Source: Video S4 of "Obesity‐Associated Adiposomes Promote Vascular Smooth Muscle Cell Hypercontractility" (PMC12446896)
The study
The authors collect adiposomes (extracellular vesicles released by fat tissue) from visceral fat of lean and obese people and of mice on standard or high-fat diet, and test whether they affect the contraction of small arteries and the calcium, membrane potential and reactive oxygen species of vascular smooth muscle cells.

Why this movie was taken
It is the lean-donor condition in a set comparing adiposome sources and bath calcium. A cultured vascular smooth muscle cell (the Methods describe primary human aortic cells) is loaded with Fluo-4 AM, a dye that brightens when intracellular calcium rises, and imaged by confocal microscopy (40x water objective, 2 frames per second) in 2 mM extracellular calcium. According to the matching figure legend, about 15 s of baseline precede adiposome addition; the addition is not marked in the frames shown. Adiposomes are not said to be labelled here. Left: grayscale fluorescence; right: the same field in pseudocolour (no colour key). Printed clock 00:01 to 01:40, read as min:s. No scale bar.

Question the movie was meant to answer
Does the cell's calcium signal change during exposure to lean-donor adiposomes, and if so when and where?

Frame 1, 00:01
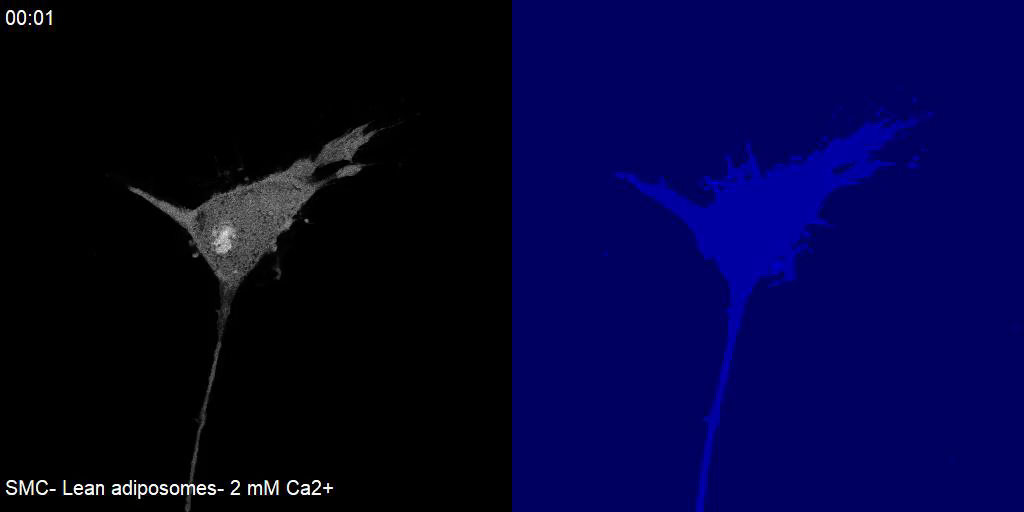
This vascular smooth muscle cell is at rest, before adiposomes are expected to arrive. It has spread on the dish into a body with several tapering processes, one very long and thin, and fine projections along its margin.

In the artery wall, such cells set vessel diameter. Resting cytosolic calcium is known to be near 100 nM, about 20,000-fold below the 2 mM bath, held there by pumps in the plasma membrane and sarcoplasmic reticulum. Calcium entering through membrane channels, or released from the reticulum through IP3 or ryanodine receptors, binds calmodulin, activates myosin light-chain kinase and drives contraction. The experiment asks whether vesicles from lean fat disturb this balance; with calcium in the bath, both entry and release remain possible.

Fluo-4 is dim and fairly even through the body and processes, with no local spark or wave, as expected of low resting calcium. One compact patch in the body is brighter, but it does not stand out in the pseudocolour, which may be scaled to baseline. It is probably dye concentrated in a perinuclear compartment or part of the nucleus, rather than a calcium event; a single frame cannot decide. Fluo-4 is non-ratiometric, so only changes from this baseline will be informative.

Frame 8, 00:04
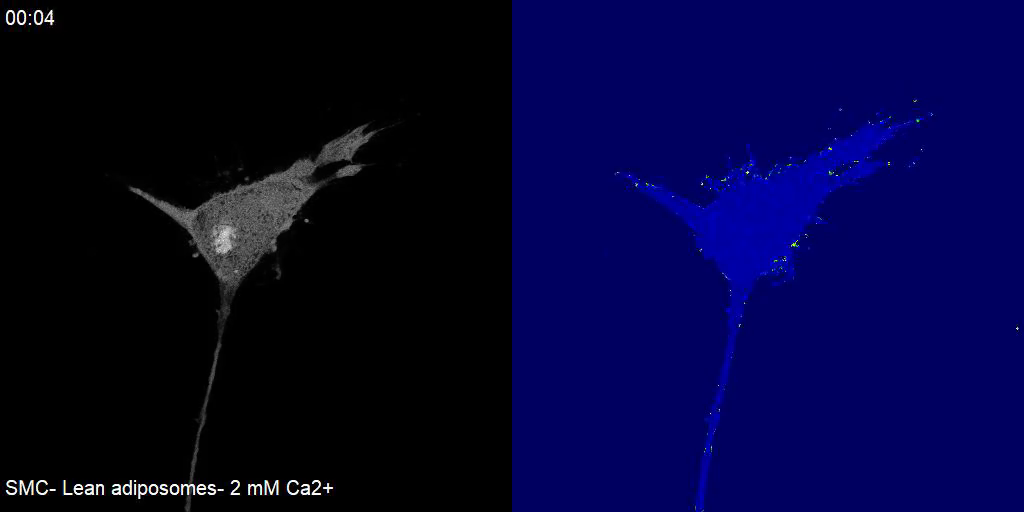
The cell is still holding its resting calcium steady. Over these three seconds Fluo-4 in the body and all the processes keeps the same brightness, the outline does not retract, and no wave or spark spreads through the cytosol. Extrusion and leak therefore appear balanced, as expected before the adiposomes arrive.

The pseudocolour now shows flickering specks along the margin, fine projections and thin processes. These are probably not calcium entering at the membrane: the grayscale shows no matching flashes, the specks do not spread inward, and one lies out in cell-free medium. The view behaves like fluorescence divided by the first frame, where very dim, thin edges turn tiny fluctuations or movements into large ratios. Small membrane calcium microdomains cannot be fully excluded, but they would need to recur in the raw signal.

The bright patch in the body stays constant and remains absent from the pseudocolour, which supports the earlier view that it is concentrated dye rather than a calcium event.

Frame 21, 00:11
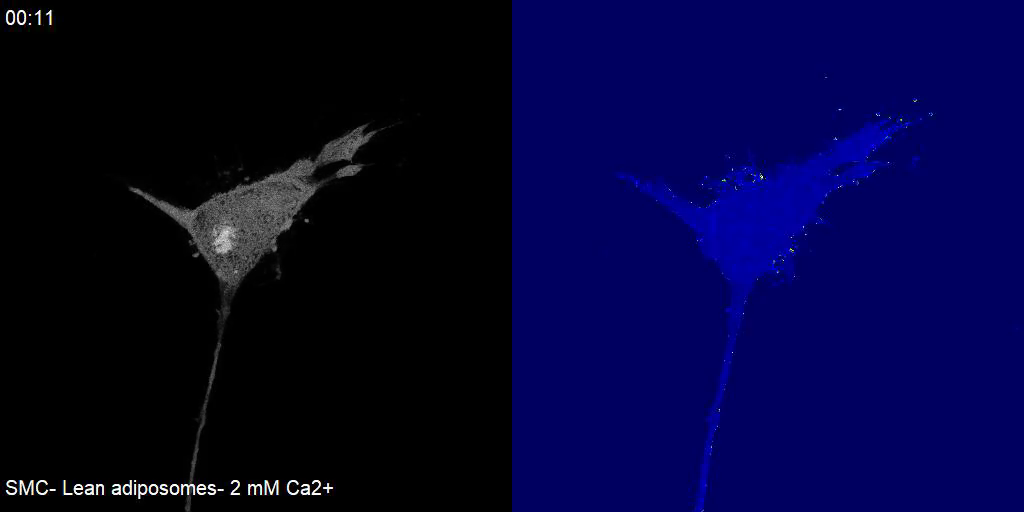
The smooth muscle cell stays quiet through about 11 s, still within the expected pre-adiposome baseline. Fluo-4 neither climbs nor pulses in the body, so this cell shows no spontaneous whole-cell calcium oscillation or travelling wave, and entry and leak are probably still matched by pumping. The outline also holds, giving no sign of contraction. At 2 frames per second, sparks lasting tens of milliseconds could be missed.

Two slow trends have nonetheless begun. The root of the long process has already lost nearly a fifth of its raw fluorescence while the body has lost about 2%, too uneven for bleaching alone; slight thinning or loss of focus is likelier than a local calcium fall. And although most marginal specks still flicker like ratio noise, one small round body beside the upper projections has brightened by about a fifth in raw Fluo-4 since the start. It is probably a bleb beginning to swell. Because this precedes the expected addition, adiposomes are unlikely to have started it. The body interior remains the better reference for a response.

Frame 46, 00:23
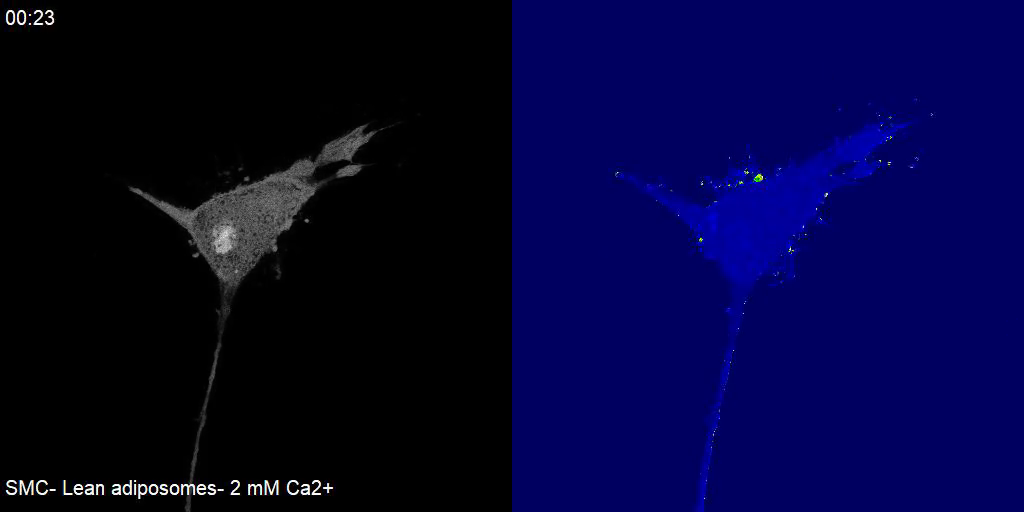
The smooth muscle cell shows no bulk calcium rise past the expected addition time of about 15 s. Fluo-4 in the body has drifted down by about 5% by 00:23, and by about a fifth at the root of the long process, continuing a decline that began before addition; the outline does not retract. If adiposomes have reached the cell, they have not triggered the rapid, cell-wide release or entry that many agonists evoke in smooth muscle within seconds. Mixing and docking may still be under way.

At the margin, the round body beside the upper projections now stands out in the ratio as a compact patch, from about 00:19. It was present but faint at the start, and in raw Fluo-4 it has brightened steadily and become about a third wider, with no flash and no step at 15 s. That is unlike random ratio noise and most likely a small bleb filling with dye-containing cytosol. Smaller sites on the lower-right and left edges are also becoming persistent. A confined calcium rise inside the bleb is possible, but nothing spreads from it into the cytosol.

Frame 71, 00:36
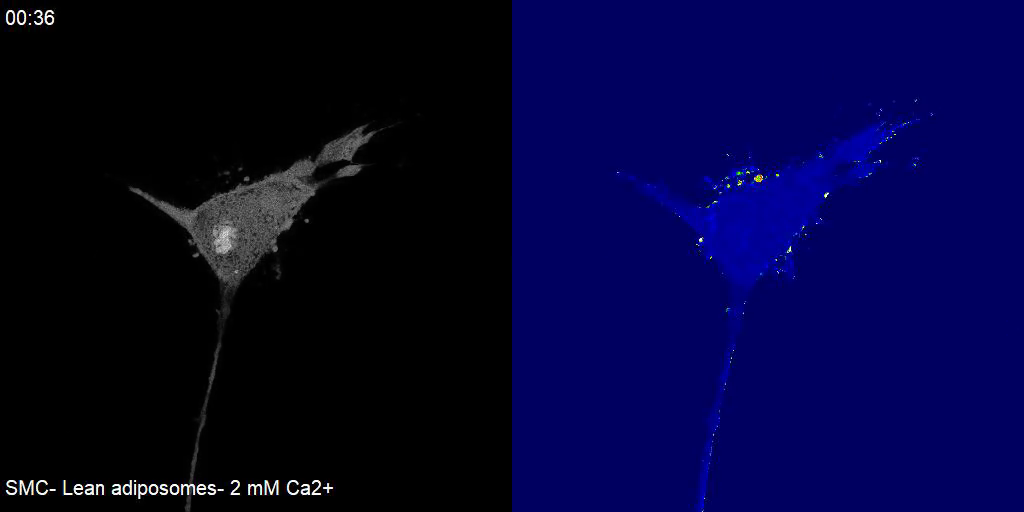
The smooth muscle cell still shows no bulk calcium rise at 00:36, about 20 s after adiposomes should have arrived. Fluo-4 in the body is about 7% below its starting level and the root of the long process nearly a third below, no wave enters the cytosol, and the cell does not shorten. Any net entry or release is therefore too small, or too well buffered and pumped away, to raise global calcium; the decline has run since the start and is more likely dye loss, bleaching or focus than calcium falling.

The margin is changing slowly. The round body beside the upper projections stays in place while its ratio climbs steadily from 00:23, and by 00:36 several smaller neighbours join it. Sites on the left and lower right edges also persist, so random noise no longer explains all the specks. Because the change builds over many seconds on opposite sides, sideways drift is unlikely. The raw Fluo-4 shows the same thing as the ratio: these rounded bodies brighten as they become better defined, so small blebs or projections are probably swelling or moving into focus. Local calcium rises in these poorly connected compartments remain possible; without labelled adiposomes, docking cannot be judged.

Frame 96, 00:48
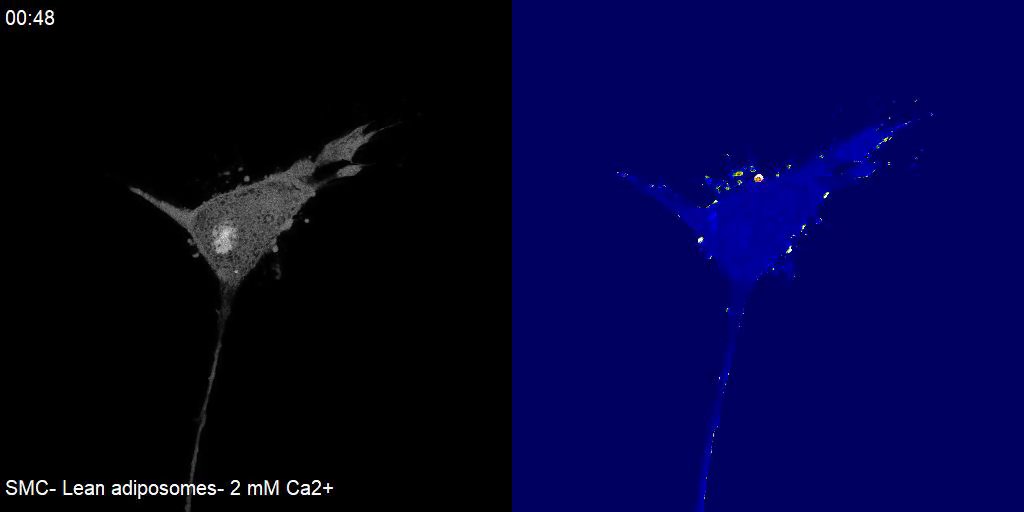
The smooth muscle cell still shows no bulk calcium rise at 00:48, some 30 s after adiposomes should have arrived. Raw Fluo-4 keeps drifting down, by about 8% in the body and a third at the root of the long process since the start; no wave enters and the cell does not shorten, so contraction is probably not being switched on.

The activity remains confined to the margin. The round body beside the upper projections keeps its place but widens, now about 1.6 times its starting width, while its ratio climbs to the top of the palette; its neighbours strengthen modestly, and the left, right and lower-right edge sites persist. Over this interval its peak raw brightness hardly changes and is close to that of the brightest cytosol in the body. That is what a bleb filling with dye-containing cytosol should do, first brightening to the level of the cytosol and then only widening. A rise lasting tens of seconds is also far slower than arterial calcium sparks, which rise and half-decay in about 20 ms each (PMC3170618). Calcium accumulating behind a narrow neck, or a shift in focus, is still possible. A patch at the base of the left process that was dim at the start brightens slightly while the body around it dims; filling or movement of that hollow would suffice.

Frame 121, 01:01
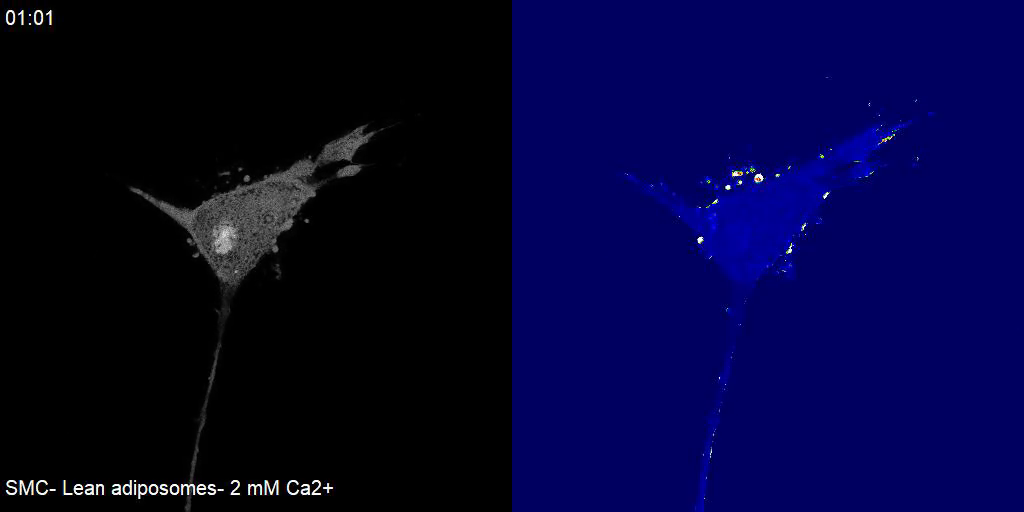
The smooth muscle cell still shows no bulk calcium rise at 01:01, about 45 s after adiposomes should have arrived. Raw Fluo-4 is about 10% down in the body and nearly 40% down at the root of the long process, and the cell does not shorten. Such unequal loss, with the processes toward the upper right barely dimming, means bleaching cannot be the whole cause; the long process is probably thinning or slipping out of focus. The patch at the base of the left process remains faint and does not spread.

The marginal bodies keep growing, but on separate schedules. The first round body is mostly at the top of the pseudocolour scale and still widening, and two or three neighbours along the upper edge intensify one after another from about 00:52. Each stays in place and none falls back. This staggering suggests separate compartments rather than one signal sweeping the membrane, though slow focus drift across blebs at different heights could look similar. Filling with dye-containing cytosol explains the widening most simply; gradual calcium loading remains possible. The bodies are probably too large to be single adiposomes, which measure 50 to 350 nm in human visceral fat (PMC12226050), and the adiposomes are not said to carry dye.

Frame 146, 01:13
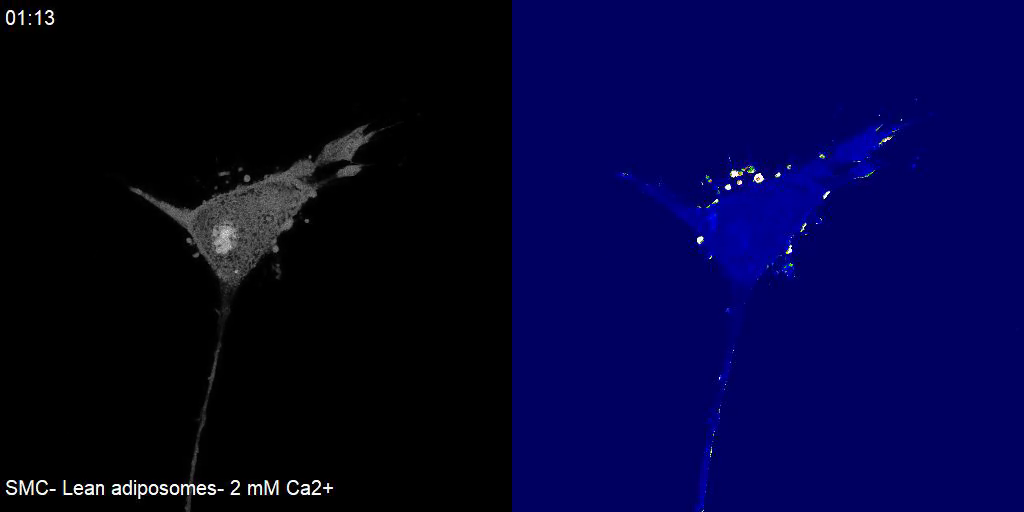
The smooth muscle cell still shows no bulk calcium rise at 01:13, nearly a minute after adiposomes should have arrived. Fluo-4 in the body sits about 10% below its start, the long process keeps fading, and the cell does not shorten. The faint patch at the base of the left process has strengthened a little but stays local.

The marginal bodies hold their high ratios, and none recovers. The first round body and its nearest neighbours now sit at the top of the pseudocolour scale, so the ratio view hides further change; raw Fluo-4 shows the first body about twice its starting width but no brighter at its peak than at 01:01. The body on the left edge also brightens markedly, and the small bodies beside the lower-right edge strengthen modestly, showing in the ratio from about 01:09, later than the upper group, which again suggests separate compartments.

Small blebs have much membrane for little volume, so a weak calcium entry could load them while the body buffers and pumps it away. That is a guess: widening at constant brightness fits filling with dye-containing cytosol better, and slow focus drift could look the same. The first body was already brightening before the expected addition, which argues against adiposomes as its trigger.

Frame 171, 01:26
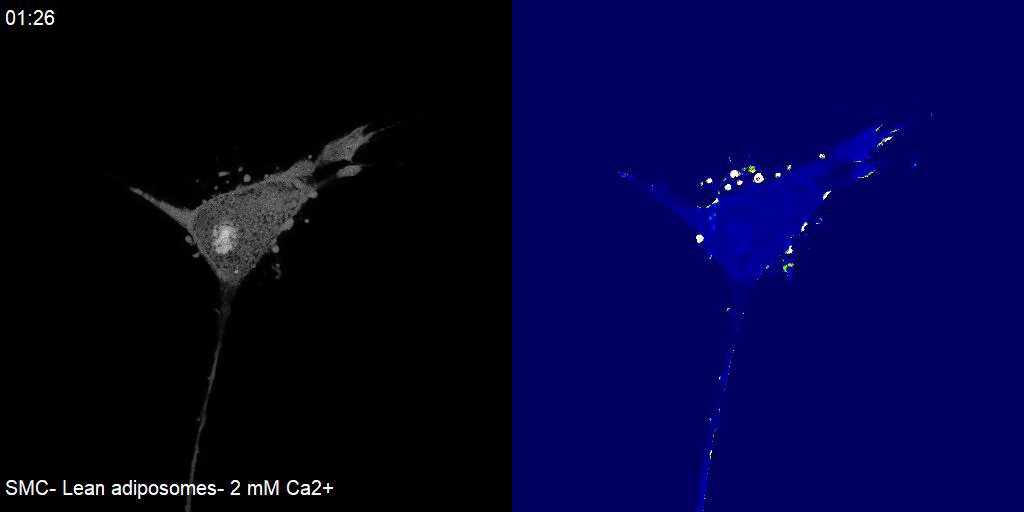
The smooth muscle cell still shows no bulk calcium rise at 01:26, about 70 s after adiposomes should have arrived. Fluo-4 in the body is about 11% below its start and the root of the long process over 40% below, and the cell does not shorten, so the contractile machinery is probably still not being recruited through a global calcium rise.

The marginal bodies are still changing, slowly and one by one. The body on the left edge brightens most in this interval, the cluster beside the lower-right edge strengthens further from about 01:17, and a small body above the left process becomes more compact and intense by 01:26, while the earlier bodies stay high.

The first round body keeps a rim with a higher ratio than its centre, if the palette runs up to white. A rim gaining most favours a bleb that has widened into space empty at baseline, or entered focus, over a uniform calcium rise inside a fixed compartment; its raw width has roughly doubled since the start while its peak has levelled off, which supports widening. The centre has risen too, but only to about the brightness of the brightest cytosol, so calcium loading is possible without being required.

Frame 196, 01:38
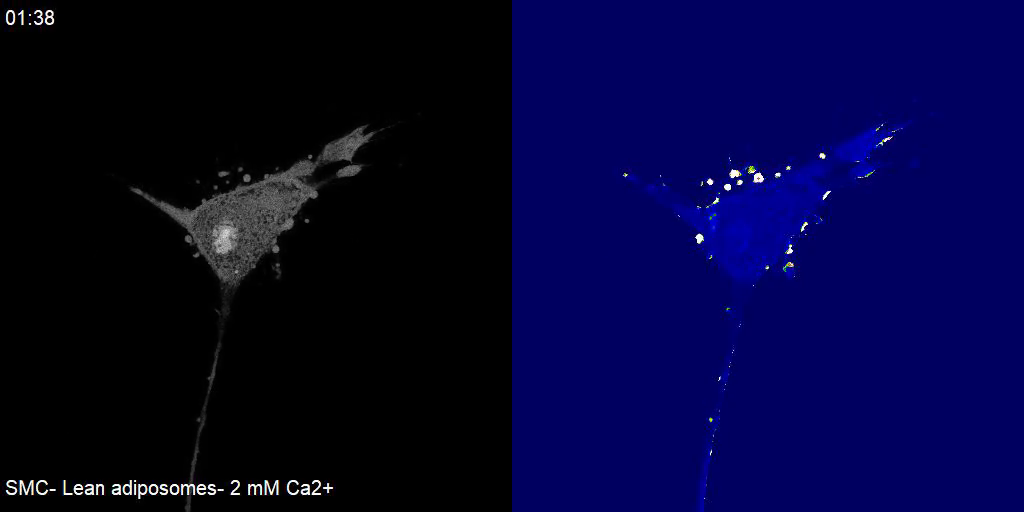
The smooth muscle cell ends this stretch without any bulk calcium rise, over 80 s after adiposomes should have arrived. Since the start, Fluo-4 has drifted down by about 12% in the body and by about half at the root of the long process; the cell does not shorten. The marginal bodies keep their places and none recovers. Because most are at the top of the palette, the ratio view looks like a plateau, but raw Fluo-4 shows several smaller bodies along the upper and lower-right edges still brightening, and the first round body still widening slightly.

Across the movie, then, this cell shows no global calcium response, only slow, staggered, lasting gains at the margin. The first was already under way in raw Fluo-4 by 00:11 and obvious in the ratio by about 00:19. Blebs filling or entering focus explain these most simply, with local calcium loading still possible; a vehicle recording would help separate them.

A quiet body suggests that lean adiposomes do not recruit contraction through bulk calcium here. It does not exclude effects that bypass it, such as Rho-kinase changing the filaments' calcium sensitivity, or signals from endothelium, which is not visible here.

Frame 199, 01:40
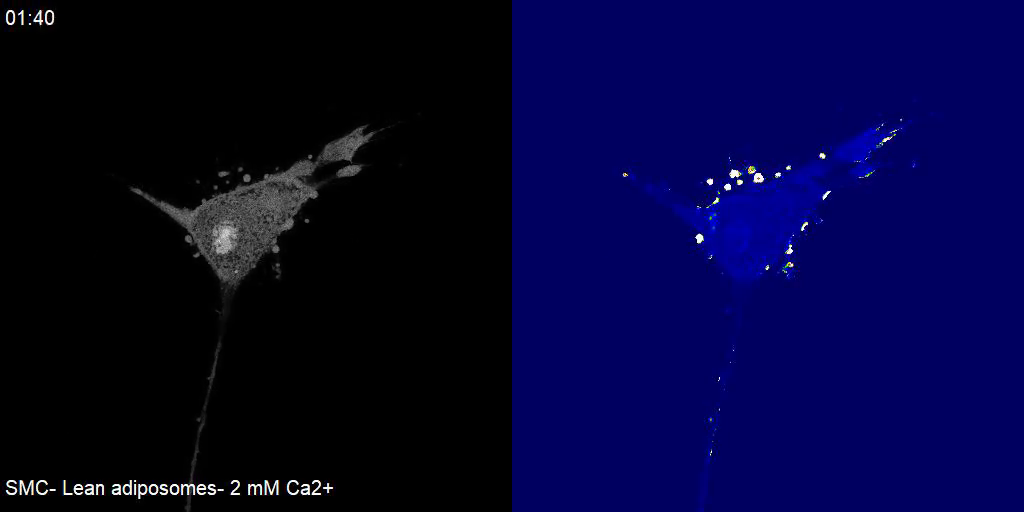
The smooth muscle cell ends the recording with its bulk calcium at rest, about 85 s after adiposomes should have arrived. Over these last two seconds Fluo-4 does not rise in the body or processes, and the cell does not shorten. The larger marginal bodies stay in place with saturated ratios, while a small speck beside the root of the long process fades, a change no bigger than the earlier flicker.

The contrast between the two is informative: brief specks come and go within a second or so, whereas the bodies have held their gain for tens of seconds, so the bodies reflect a lasting change in content, volume or focus. The lack of recovery gives no sign of calcium being cleared from them, but bleb filling or focus drift would not reverse either. The movie therefore shows no global calcium response to lean adiposomes, and leaves the cause of the marginal change open.

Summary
A vascular smooth muscle cell keeps cytosolic calcium low with membrane and reticulum pumps. A sufficient rise, by entry or release, activates calmodulin and myosin light-chain kinase and drives contraction. This cell showed no global rise from 00:01 to 01:40. Before about 15 s the body was quiet, and afterwards no wave entered it and the cell did not shorten.

Its Fluo-4 instead drifted down from the first seconds, by about 12% in the body and about half at the root of the long process by the end, but by only about 5% in the processes toward the upper right. Bleaching alone would be more even, so thinning, dye loss or focus change probably adds to it; a small calcium fall is possible.

The margin changed most. One round body beside the upper projections was already brightening in raw Fluo-4 by 00:11, stood out in the ratio from about 00:19, and was joined by neighbours by 00:36; many had saturated ratios by 01:26. It roughly doubled in width, while its peak rose to about the brightness of the brightest cytosol and levelled off from about 00:48 to 01:01. That is the course expected of a bleb filling with cytosol.

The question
The movie answers partly. It gives a clear negative for a global calcium rise: Fluo-4 in the body does not increase at any time after 00:01. The same reading of the companion recording with obese-donor adiposomes in 2 mM calcium finds body fluorescence more than doubling, starting just before 00:30, so a response of that kind would have been seen here. The signal does change at the margin, first along the upper edge, then more widely by 00:48 and strongly by 01:26, without recovery. Those gains do not establish that calcium rose there, because blebs widening into space that was dim at baseline also raise the ratio. Nor do they point to adiposomes: the first began before the expected addition, without a step at 15 s, and rounded bodies also appear or enlarge at the edge of the obese-adiposome cells, including the one in calcium-free bath. Addition is unmarked, there is no vehicle control here, and one cell per condition cannot represent lean or obese donors.

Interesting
1. Fine projections above the body at 00:01 largely fade as round bodies grow there. The projections may be beading, or swelling into blebs or migrasome-like bodies. I am fairly sure that shape changes, but unsure of the mechanism. A membrane dye with z-stacks, vehicle controls and reduced laser exposure would separate adiposome effects from mechanical disturbance, phototoxicity and focus drift.

2. The bodies gain signal at different times and keep it. They could simply be filling with cytosol, or be nearly isolated compartments that also load calcium; elevated calcium within expanding blebs has been reported in other cells (PMC13083957). My confidence in calcium loading here is low. A calcium-insensitive dye alongside Fluo-4, lean adiposomes in calcium-free bath, and bleaching one body to test its exchange with the cell would distinguish these.

3. The long process dims far more than the body, most at its root, and from before the expected addition. It may be thinning, losing cytosol or leaving focus. I am sure of the dimming, not its cause. Fluorescence also declined in the calcium-free recordings and in the thin, dim regions of the obese-donor cell before its response, so it is probably not specific to lean adiposomes. A volume dye and z-stacks, with unexposed cells imaged only at the end, would test this.

